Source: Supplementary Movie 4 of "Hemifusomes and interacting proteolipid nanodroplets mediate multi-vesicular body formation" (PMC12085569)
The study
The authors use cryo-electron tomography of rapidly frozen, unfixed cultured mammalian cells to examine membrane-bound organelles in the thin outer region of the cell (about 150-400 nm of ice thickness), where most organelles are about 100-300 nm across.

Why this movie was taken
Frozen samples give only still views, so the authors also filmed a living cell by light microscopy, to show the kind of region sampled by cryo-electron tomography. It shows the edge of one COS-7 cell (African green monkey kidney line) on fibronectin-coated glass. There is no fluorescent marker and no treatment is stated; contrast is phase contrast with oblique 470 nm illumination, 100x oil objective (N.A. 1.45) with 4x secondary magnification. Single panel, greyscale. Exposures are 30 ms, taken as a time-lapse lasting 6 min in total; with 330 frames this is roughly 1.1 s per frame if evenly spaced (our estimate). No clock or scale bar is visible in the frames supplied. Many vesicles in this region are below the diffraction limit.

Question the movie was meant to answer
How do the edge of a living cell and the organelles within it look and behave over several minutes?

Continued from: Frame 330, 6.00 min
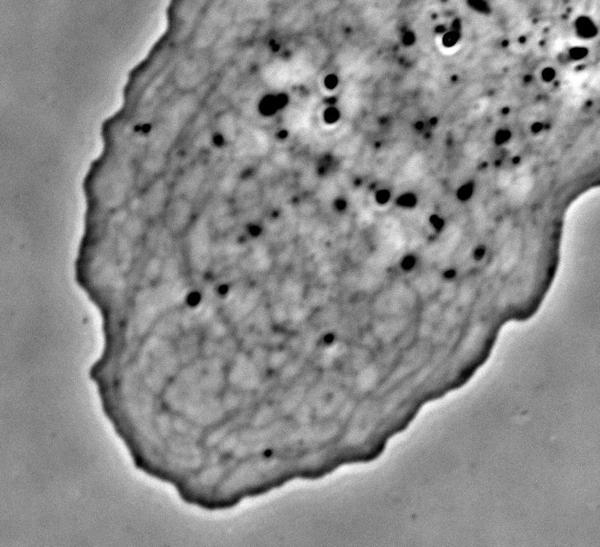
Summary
The thin margin of this COS-7 cell is a slowly reshaping sheet through which organelles move individually. Motors on microtubules probably drive their brief runs, and tethers or crossing tracks probably hold them between runs; none of these is labelled. Within the first minute, small bodies ran, stalled and met, while the largest barely moved. The cluster beside the concave edge opened by 2.10 min, regathered by 2.41, spread by 3.36, reformed by 4.01 and scattered again by 4.32. Some bodies also reversed direction; purified dynein and kinesin on one vesicle are enough to give runs, pauses and reversals [PMC10662051]. From about 3.5 min, one organelle entered the sparse peripheral mesh and travelled in bursts almost to the tip by 6.00. The mesh, probably mostly ER, kept redrawing throughout. The edge stayed scalloped and changed little for about 3.5 min, apart from a slight inward creep at the tip and flanks. The opposite margin then retracted in two phases, before about 4.6 min and after about 5.0, passing through a sharp cleft. By 6.00 it had withdrawn by up to about two large-organelle widths, and the visible cell area had fallen by about 4%.

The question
The movie answers this partly. It clearly shows a spread edge making small local protrusions and retractions and then a sustained one-sided retraction, a remodelling mesh, and compact organelles alternating rest, directed runs and reversible contact. Frames at 0.00, 1.70 and 3.36 min show changing clusters within a nearly fixed outline; 4.61 and 6.00 show the peripheral run and the retraction of the opposite margin. The movie does not identify organelles, motors or tracks, separate fusion from overlap, or resolve most vesicles of 100-300 nm. The apparent scarcity of organelles in the outermost zone may therefore be partly a detection limit. It is one cell, so typical behaviour is unknown.

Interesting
First, the opposite margin pulls in from about 3.5 min, while the large two-lobed organelle, nearly still until then, shifts inward by about two of its widths and a body beside that edge drifts inward faster than before. Contraction of the actomyosin network could carry poorly motile organelles. Confidence is low: the greatest edge retraction lies nearer the tip, the large organelle moves much farther than the edge closest to it, and other organelles on that side run tipward meanwhile. Image F-actin and myosin II, then inhibit myosin with blebbistatin.

Second, the two large rounded bodies are apart at 0.00, in contact from about 0.8 to 3.4 min, narrowly apart until about 4.7, in contact again, then apart from 5.22 with a small profile between them. A small body joined one of them at about 4.67, so that profile may be a docked vesicle rather than a membrane tether. Reversible contact is fairly certain; what lies between them is a guess. Label lysosomes and lipid droplets, then use correlated cryo-electron tomography.

Third, the peripheral organelle keeps moving along the margin but repeatedly stalls: quick runs near 3.8, 4.4, 4.8, 5.4 and 5.8 min alternate with pauses. ER contacts or track crossings could cause the pauses; in other cells, tethering to the ER by SNX19 slows endolysosomes [PMC8316374]. The stop-start motion is well supported, the cause is not. Image ER and microtubules together, then depolymerise microtubules with nocodazole.

